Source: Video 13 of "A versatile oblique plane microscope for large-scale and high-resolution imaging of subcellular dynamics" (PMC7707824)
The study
The authors build a single-objective light-sheet microscope (oblique plane microscope), measure its resolution, field of view and speed, and try it on many kinds of living cells, embryos and tissue sections.

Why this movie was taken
It is a test of imaging that needs a large field, fine detail and speed together. The sample is dissociated primary cortical neurons from embryonic day 18 rats, grown on glass-bottom dishes, infected on day 5 in culture with a lentivirus carrying the calcium sensor GCaMP6f (brighter when calcium rises) and imaged live on days 12-16. No stimulation or drug treatment is described for the recording. There is one grayscale panel showing GCaMP6f fluorescence. Volumes were taken at 7 Hz (about 0.14 s apart); the printed clock runs from 0 to about 28.5 s. The matching still figure is a maximum intensity projection of deconvolved data; the movie caption does not say whether the same processing was used. Scale bar 20 µm.

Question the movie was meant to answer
Does the GCaMP6f signal change over the recording, and if so where in the cells and how quickly, and how much fine structure of the neurons can be seen at this speed?

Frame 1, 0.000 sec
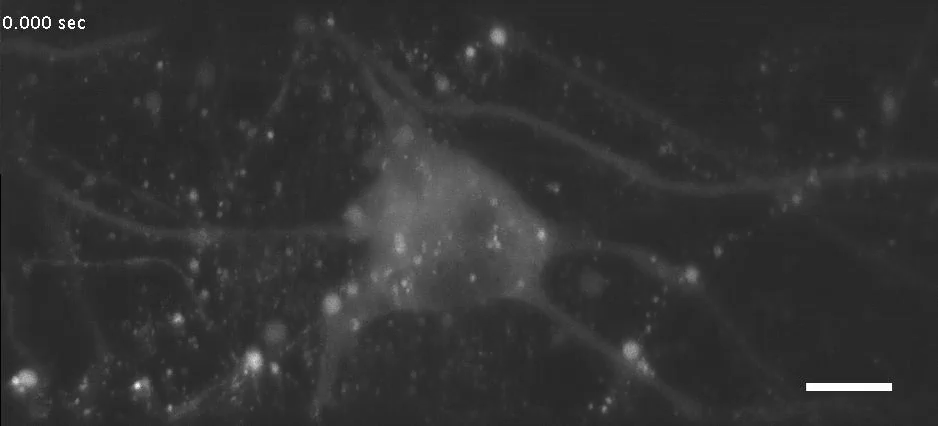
A cultured rat cortical neuron, with a large cell body and several tapering processes that are probably dendrites, sits among neurites that may belong to neighbouring cells. By days 12-16, such cultures have usually formed synapses and often fire spontaneous bursts. Spikes open voltage-gated calcium channels in the soma, dendrites and axon terminals, while glutamate can admit calcium through NMDA receptors at synapses. Pumps, exchangers and the endoplasmic reticulum then clear it. GCaMP6f brightens as calcium binds its calmodulin domain, typically rising within tens to hundreds of milliseconds and fading over several hundred. Sampling at 7 Hz should therefore catch transients and show whether they are local or cell-wide, but not separate the spikes within a burst. With no stimulus described, any activity would be presumably spontaneous.

The neuron now looks to be near resting calcium: its soma and dendrites carry a weak, even signal, though one frame cannot establish a baseline. A dimmer zone within the soma may be the nucleus, from which GCaMP6f is usually largely excluded. The bright puncta in and around the cell need not be calcium hotspots; they could be sensor aggregates, autofluorescent lysosomes or debris, while the beaded strand beside the dendrites could be an axon with varicosities. Whether they flicker will help separate these possibilities.

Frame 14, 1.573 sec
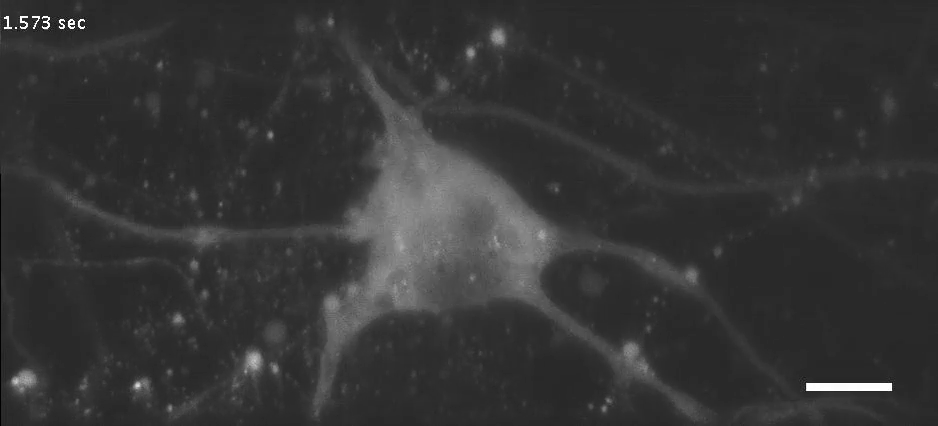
The neuron has fired, most likely a spike or short burst, and calcium has risen through the whole cell rather than at one site. At 1.144 s its lower dendrites are already brighter while the soma is still dim; by 1.287 s the soma and all its main dendrites are bright, along with fine side branches barely visible before. Back-propagating spikes opening voltage-gated channels would explain so fast a spread, since calcium diffusion is far too slow. The lower-first order need not mean dendritic initiation: each volume is scanned over about 0.14 s, so a late-scanned region could catch the onset first.

By 1.573 s GCaMP6f is already fading as calcium is cleared and unbinds. The long upper neurite stays dim, so it probably belongs to another, quiet cell. The puncta and beaded strand do not brighten, which argues against calcium hotspots. The soma dimmed slightly before firing, so the first frame may have caught the tail of an earlier transient, or the sensor bleached.

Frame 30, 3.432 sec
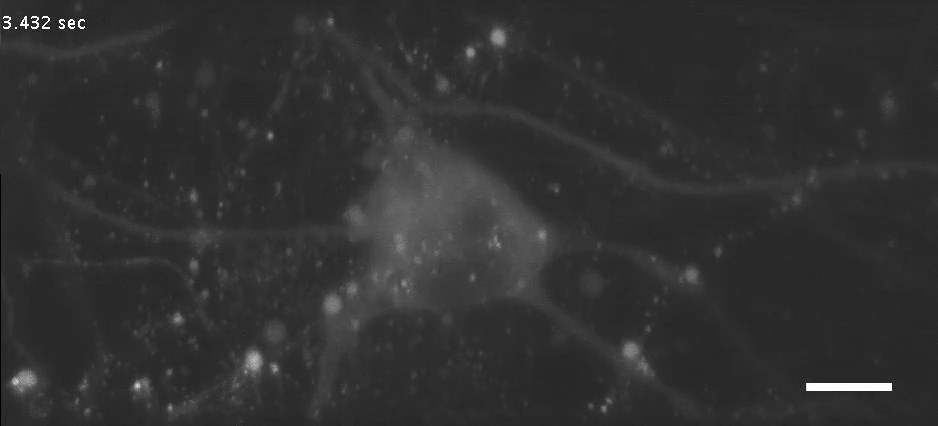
The neuron is clearing its calcium load and does not visibly fire again. GCaMP6f falls fastest up to about 2.1 s, then only creeps down, and the thin dendrites recover before the soma: the left and right-hand branches are nearly back to faint outlines by 2.145 s, while the cell body is still fading at 2.574 s. Geometry probably explains the order. Pumps and exchangers sit in the plasma membrane, and a thin process has far more membrane per unit volume than a large soma. The sensor's own calcium unbinding and buffering also slow the visible decay, so true calcium probably fell sooner.

As the upper dendrite dims, the long neurite can be followed running alongside it past the cell, which supports its belonging to another neuron. The puncta keep their brightness while the cytosol fades around them, further evidence that they are not reporting this calcium signal.

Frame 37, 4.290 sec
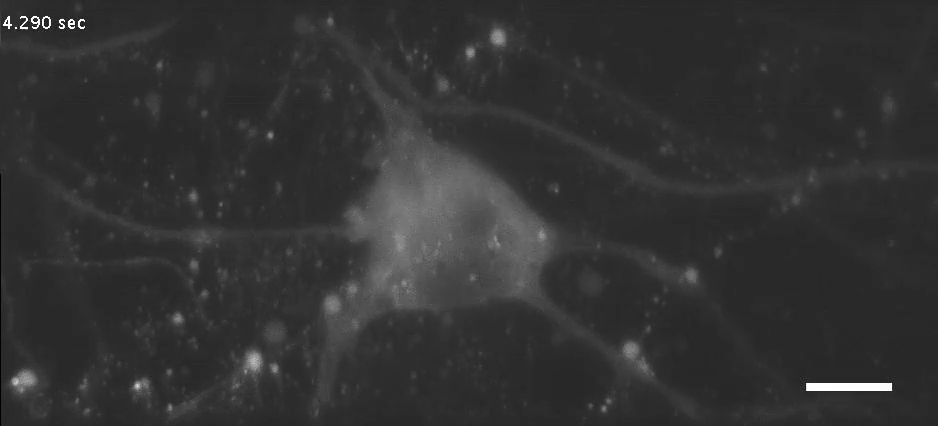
The neuron has fired again, about 2.4 s after the first event, and calcium has once more risen throughout the cell. GCaMP6f goes from dim at 3.432 s to bright in the soma and all main dendrites by 3.575 s, too fast for diffusion and consistent with back-propagating spikes. The upper dendrite and its fine side branches brighten further at 3.718 s while the lower dendrites already dim, so the lower-first order repeats; scan timing could still explain it.

Clearance then dominates: by 4.290 s the thin dendrites are again faint while the soma stays brighter than before this spike or burst, repeating the earlier order of recovery. Two similar transients suggest recurrent firing, driven by synaptic input or intrinsic excitability, which the movie cannot separate.

The round zone in the soma stays darker even at peak calcium, supporting a nucleus that excludes the sensor. The long upper neurite again does not join in, strengthening its assignment to another cell.

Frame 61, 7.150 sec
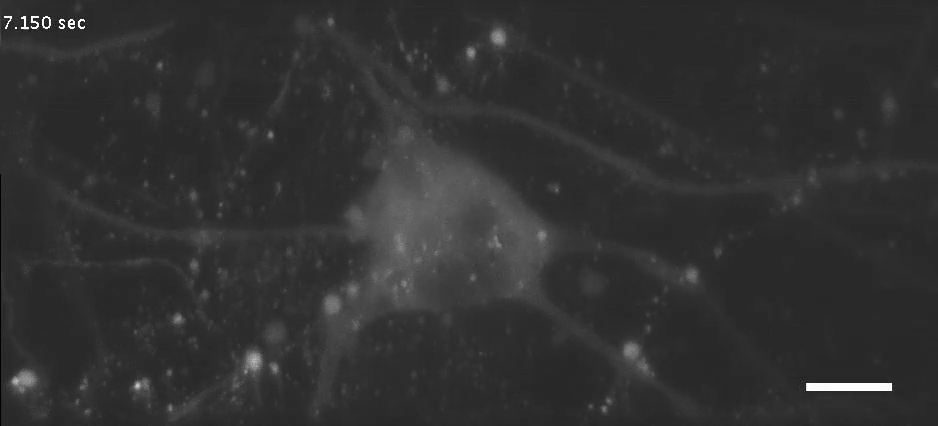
The neuron has cleared its second calcium load, fired a third time and is recovering again, but this event is only about half as large as the first two: the soma gains roughly 26 grey levels of GCaMP6f against about 50 before. Fewer spikes in the burst would explain that most simply. The rise still reaches the whole cell. The lower dendrites brighten first, at 6.006 s, and by 6.149 s the soma, upper dendrite, its side branches and the left dendrite have joined, so spikes invading the whole dendritic tree remain the best explanation.

The third event begins 2.4 s after the second, matching the earlier gap. This hints at a rhythm, perhaps from recurring network bursts or the cell's own pacemaking, with slow potassium currents or synaptic recovery setting the pause; three events cannot prove it.

By 6.721 s the dendrites are back close to their resting signal while the soma still holds about a third of its rise; at 7.150 s the soma is only slightly brighter than before firing. The long upper neurite stays uninvolved.

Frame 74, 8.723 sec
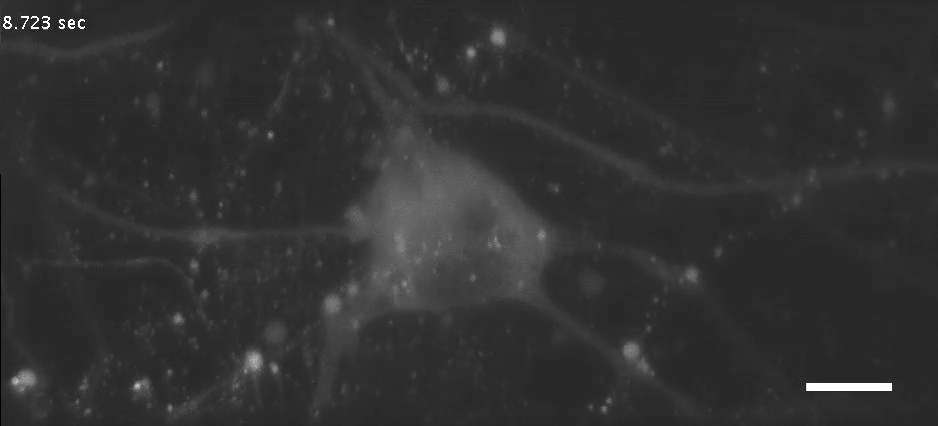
The neuron has fired a fourth time and again largely cleared its calcium, but it waited less: only about 1.0-1.7 s separates this onset from the third. This weakens the regular rhythm I suggested earlier; irregular synaptic or network drive, or variable excitability, now fits better. GCaMP6f is high at 7.436 s throughout the soma, main dendrites and fine side branches, so spikes again probably invaded the whole tree despite the short rest.

Recovery is steep at first: the side branches fade by 7.579 s, the main dendrites are much dimmer by 7.865 s, and from 8.294 s the soma only drifts down. The early drop again favours rapid clearance in thin processes, while sensor unbinding and slower somatic extrusion probably shape the tail.

A broader zone low in the soma also stays relatively dim at peak, so my nuclear assignment is uncertain: this could be the nucleus, and the smaller round zone a vacuole or other sensor-poor compartment.

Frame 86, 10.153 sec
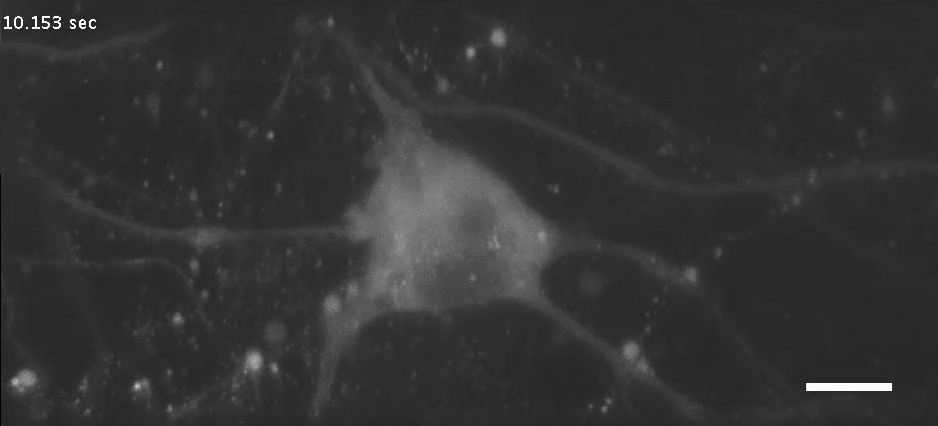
The neuron has fired a fifth time, after clearing most of its remaining calcium. Its soma and dendrites drift down until 9.438 s, and by 9.724 s GCaMP6f is high throughout the soma, all main dendrites and fine side branches, again fitting spikes that invade the whole tree. This onset comes about 2.0-2.6 s after the fourth, like the first two gaps, so the short third gap may be an extra burst within a loose rhythm; random synaptic drive still fits.

Clearance starts at once. The side branches are fading by 9.867 s, and at 10.153 s the dendrites are much dimmer while the soma keeps more signal than before firing, consistent with slower somatic recovery.

The broad dim zone low in the soma brightens somewhat at peak, yet stays below its surroundings. If it is the nucleus, cytoplasm above and below it could supply that rise in a projection; calcium reaching some nuclear sensor is also possible. The long upper neurite remains uninvolved.

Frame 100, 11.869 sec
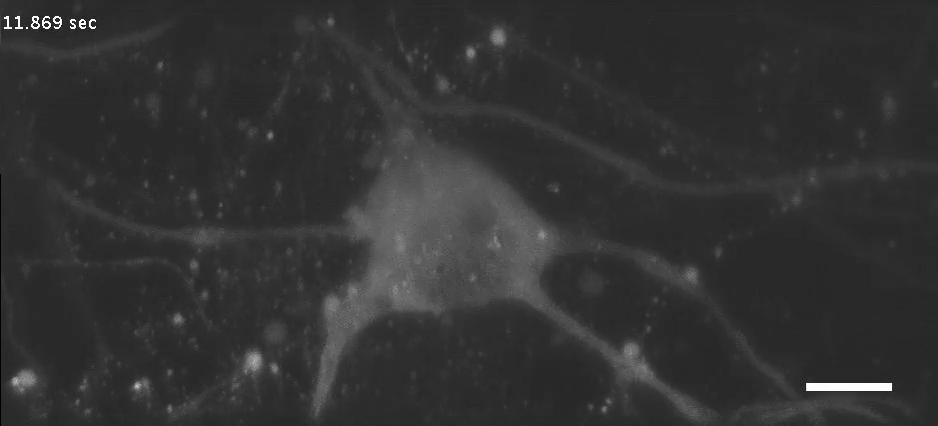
The neuron has finished clearing its fifth calcium load and is now caught at the onset of a sixth rise, probably another spike or burst. GCaMP6f falls smoothly in the soma and dendrites, quickest at first and then creeping, and shows no local rise up to 11.726 s. By 11.869 s the lower dendrites are bright, including the thin far stretch of the right-hand dendrite and fine neurites near its tip. The left dendrite and lower soma have risen a little, but the upper dendrite has not.

The lower-first pattern has appeared at every onset so far. At one level across the field, the separate lower dendrites have brightened to a similar degree, and higher up the left and right-hand dendrites again match each other. An onset during the scan of one volume explains that better than initiation in a particular dendrite.

The broad dim zone low in the soma nearly blends with its surroundings because it has itself begun to brighten while the soma above it has hardly risen. This onset comes 2.3 s after the fifth, which again favours a loose rhythm with the short gap as an exception.

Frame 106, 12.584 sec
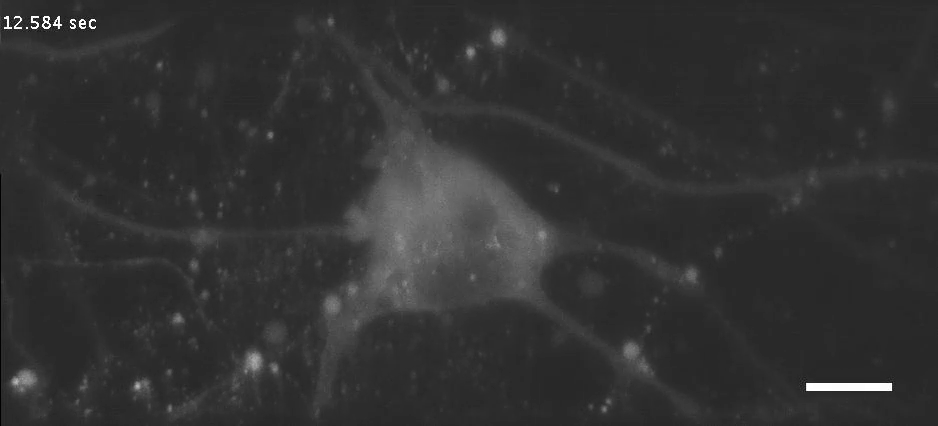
The neuron completes its sixth calcium rise within one volume and then begins clearing it. By 12.012 s the upper dendrite and its fine side branches, faint at 11.869 s, have joined the soma and the other dendrites at high GCaMP6f. So this was again a whole-cell event, as expected if spikes invade the entire tree, and the partial rise in the last note was only its onset, consistent with a scan catching it midway.

Decay starts at once: the side branches are well down by 12.155 s, and by 12.584 s the dendrites are faint while the soma still holds more signal, repeating the faster recovery of thin processes.

At peak the broad zone low in the soma is again dimmer than its surroundings, yet relative to rest it brightens more than the upper soma and it recovers faster. That is how thin cytoplasm behaves. The cytoplasm could be a thin layer over a nucleus, or simply the soma's tapered lower margin, so the nuclear assignment stays open. Several smaller round dark spots also appear in the bright soma, probably vacuoles or large organelles that exclude the sensor.

A faint neurite at the far upper right brightens sharply at 12.012 s, one volume after this onset began. It may belong to another cell, and one coincidence cannot show shared drive.

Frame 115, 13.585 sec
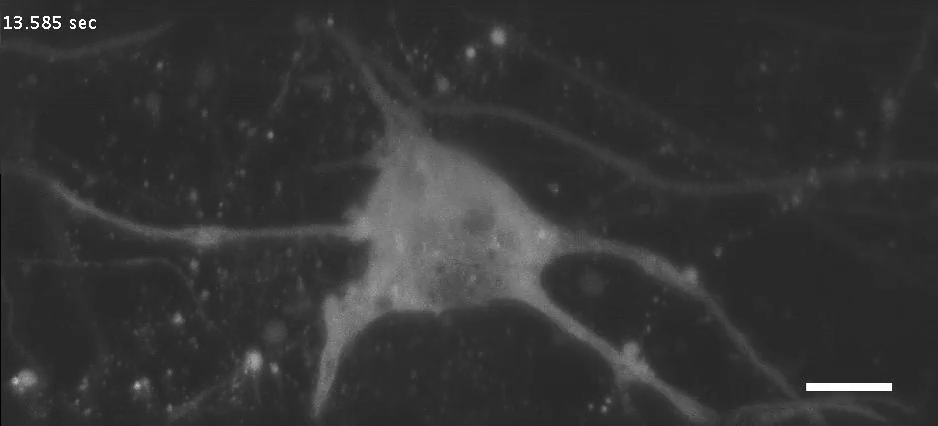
The neuron is firing a seventh time, again most likely a spike or short burst invading the dendritic tree, and this volume catches the rise before it is complete. Its calcium first fell slowly, with soma and dendrites drifting down until 13.442 s and no visible local rise beforehand. By 13.585 s GCaMP6f is high in the left and lower dendrites, including the far right-hand branch, and the soma has risen strongly. The upper dendrite has risen only part of the way and its fine side branches are still faint. This is the same lower-first order as at earlier onsets, which a scan meeting the event midway explains, so the faint side branches probably have yet to brighten.

This onset follows the sixth by only about 1.7 s, a second shorter-than-usual gap. The short gap before the fourth event was therefore not a lone exception, and irregular drive within a loose range fits better than a fixed pacemaker.

The surroundings and the long upper neurite hold their brightness as the cell brightens, so the change belongs to this cell's calcium. The puncta within it lose contrast only because the cytosol around them has filled with signal. The faint neurite at the far upper right brightens in this volume too.

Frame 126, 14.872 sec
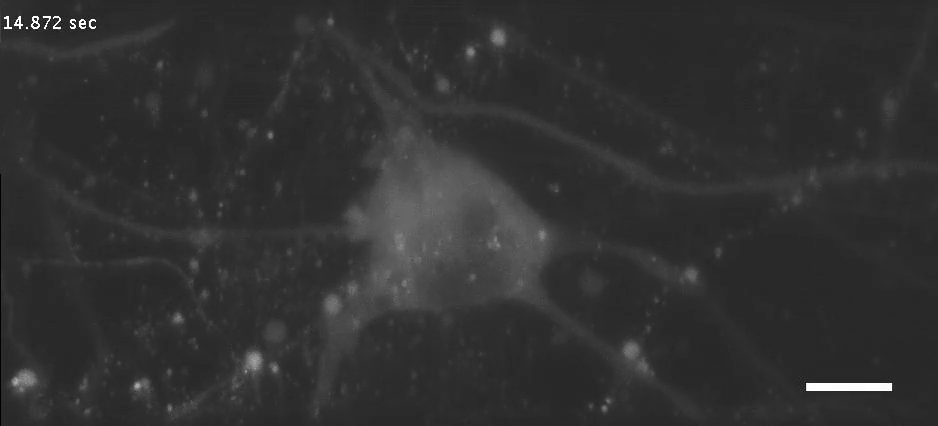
The neuron first completes its seventh calcium rise, then clears it and does not visibly fire again before 14.872 s. At 13.728 s the upper dendrite and its side branches, only partly risen at 13.585 s, reach their highest GCaMP6f, and the soma gains slightly, while the left and lower dendrites already dim. By 13.871 s the left and lower dendrites have dropped sharply, and the far right-hand branch is almost lost by 14.014 s. The upper dendrite still stands out at 13.871 s because it peaked one volume later; it then fades about as fast as the others. That fits scan timing rather than slower clearance there.

After about 14.3 s the dendrites are near rest, but the soma keeps falling and is still slightly above its pre-event level at 14.872 s. As its cytosol dims, the small dark spots lose contrast, as expected for compartments that lack sensor, while bright puncta re-emerge in unchanged places, including one at the base of the lower left dendrite. These puncta were masked by the calcium rise, not activated by it. The long upper neurite stays steady throughout.

At 14.872 s the faint far upper-right neurite brightens again although this cell is quiet, so it probably belongs to another neuron that can fire on its own schedule.

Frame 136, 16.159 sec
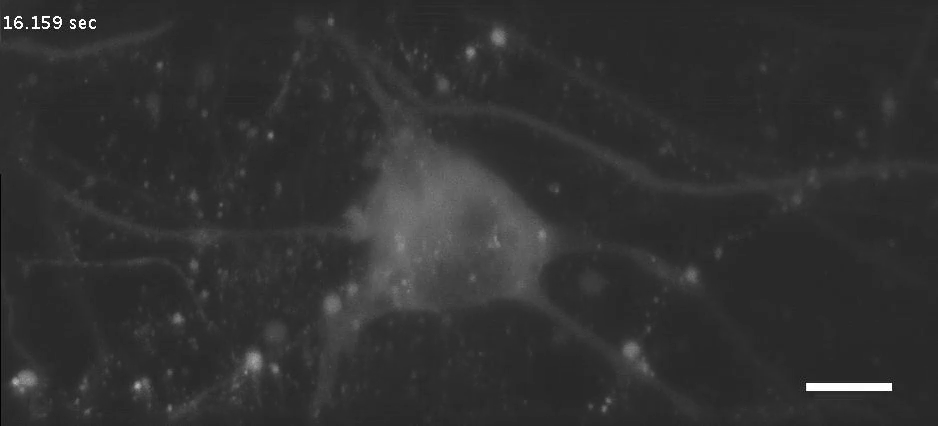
The neuron has fired an eighth time, again probably a spike or short burst invading the whole tree, and has cleared most of the calcium. By 15.158 s GCaMP6f is high in the soma and all main dendrites, with the upper side branches and the fine neurites near the lower right-hand tip also bright, so this volume lies close to the peak.

The onset follows the seventh by only about 1.3-1.9 s, giving two shorter gaps in a row. The cell may be entering a more active spell through stronger network drive or greater excitability, though irregular firing alone could produce this.

Clearance follows the same order. The side branches are fading by 15.301 s and the dendrites are faint by 15.730 s, while the soma declines slowly. At 16.159 s the soma remains slightly brighter than just before firing, but it has had less time to recover, so this does not show calcium accumulating from event to event.

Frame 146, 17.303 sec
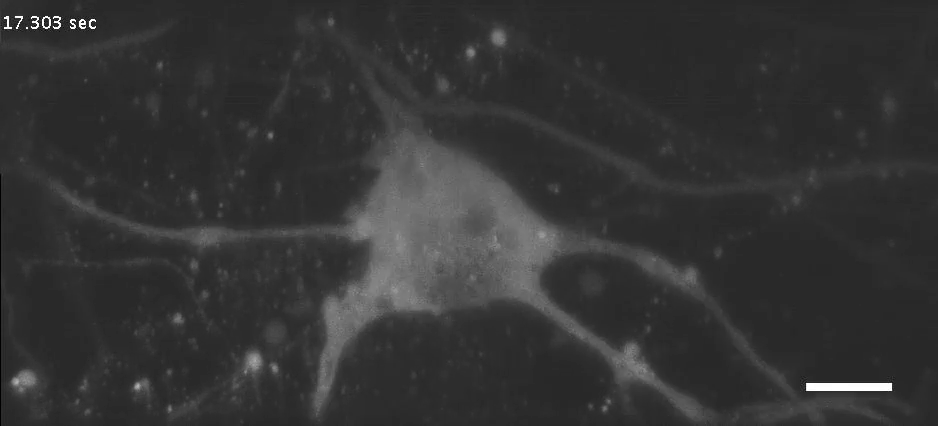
The neuron has kept clearing its eighth calcium load and is now at the start of a ninth rise, again probably a spike or short burst. GCaMP6f drifts down in the soma and dendrites until 17.017 s, with no local rise beforehand, so the extra somatic signal at 16.159 s was unfinished recovery rather than accumulation.

By 17.303 s calcium is high in the lower and left dendrites, the far right-hand branch and the fine neurites near its tip. The soma is also brighter, but the upper dendrite has barely risen and its side branches remain faint. This repeats the onset pattern at 11.869 s, so a scan catching the event midway remains likelier than activity confined to the lower dendrites; the next volume should tell.

This onset follows the eighth by about 1.9-2.4 s, back near the commoner spacing. The two shorter gaps therefore did not lead into a sustained active spell, and irregular firing around a loose rhythm fits better.

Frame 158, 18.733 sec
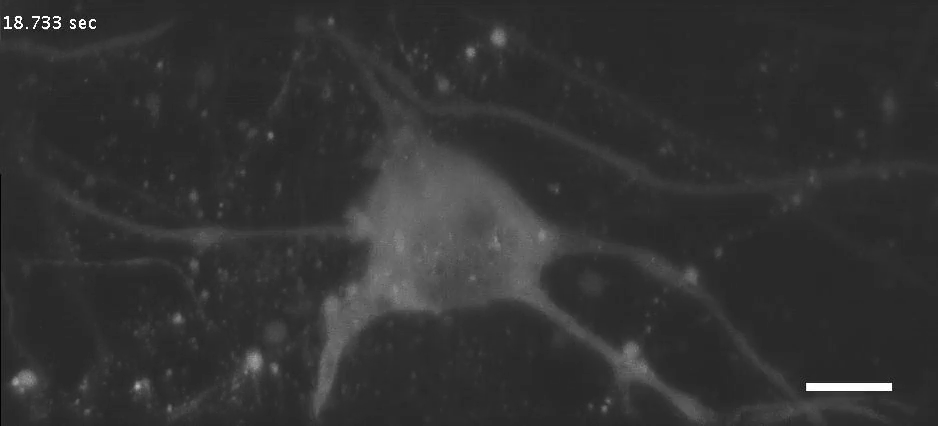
The neuron completed its ninth calcium rise throughout the cell, cleared most of it, and is now starting a tenth, probably another spike or short burst. By 17.589 s the upper dendrite has joined in, while the left and lower dendrites are already dimming, so the partial rise at 17.303 s was an onset and not activity confined to the lower dendrites. GCaMP6f then falls quickly in the dendrites, while the soma fades more slowly until 18.447 s.

At 18.733 s calcium is high again in the lower dendrites and lower edge of the soma, but the left dendrite has risen only modestly and the upper one hardly at all. The active region reaches less far up than in the previous onset. A front that moves from event to event fits spikes falling at different moments within a scan, though it does not exclude real differences between dendrites.

This onset follows the ninth by only about 1.1-1.7 s, among the shortest gaps, which further supports irregular firing.

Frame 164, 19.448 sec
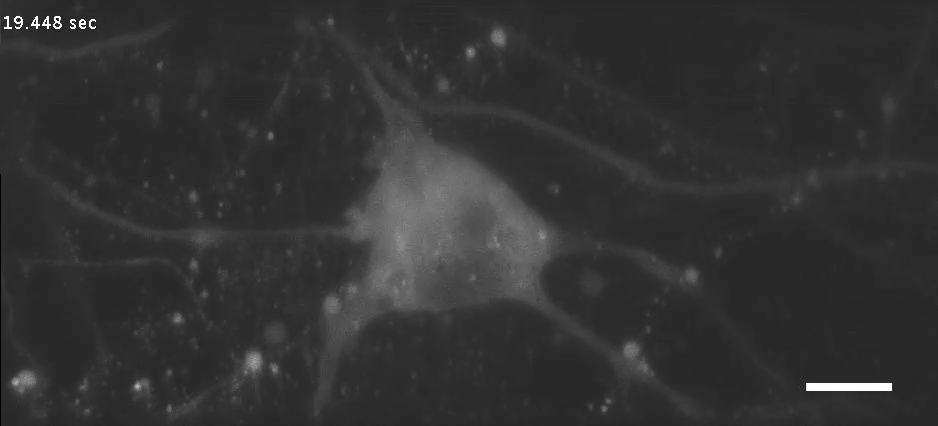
The neuron has completed its tenth calcium rise throughout the cell and is already clearing it. By 18.876 s GCaMP6f is high in the soma, left dendrite and upper dendrite with its fine side branches, so the low, partial rise at 18.733 s was again only an onset. The upper part catching up within one volume fits a scan that met the spike or burst midway, although real differences between dendrites are not excluded.

Clearance repeats the usual order: side branches weaken from 19.019 s, and by 19.448 s the far right-hand branch is almost lost and the other dendrites are faint, while the soma keeps more signal. The broad dim zone low in the soma stands out once the surrounding cytoplasm has filled with calcium; it could be a sensor-poor nucleus under thin cytoplasm or a thin margin of the soma.

The faint neurite at the far upper right brightens too, starting at 18.876 s and peaking at 19.019 s, then fades over several volumes like a calcium transient. It rose close to this cell's firing here, but earlier, at 14.872 s, it rose while this cell was quiet. It is therefore probably another neuron's process, sometimes but not always active together with this one.

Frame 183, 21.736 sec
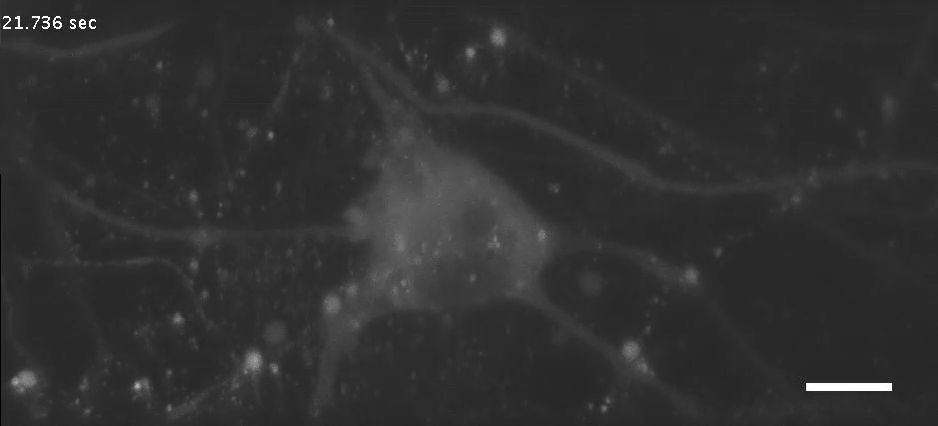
The neuron has stayed quiet, clearing its tenth calcium load without visibly firing again. GCaMP6f keeps falling in the soma, ever more slowly, and flattens by about 21.6 s, while the already faint dendrites level off earlier.

Three seconds have now passed since the tenth onset, the longest pause so far. Coming after one of the shortest gaps, it weakens the idea of a tight pacemaker further. Reduced synaptic drive, or slow potassium currents built up by two closely spaced events, could explain it, but this movie cannot tell them apart.

The surrounding network is not silent meanwhile. The faint neurite at the far upper right brightens at 20.163 s, in the middle of this pause, and fades again within about a second, while this cell shows no response. That confirms activity independent of this neuron, and shows that activity in that neurite is not enough to make this cell fire.

The long rest also gives the clearest view of the baseline: the soma settles to a weak, fairly even signal, no higher than before the first event, so repeated firing has not left calcium elevated. Its puncta stay in place and do not depend on firing.

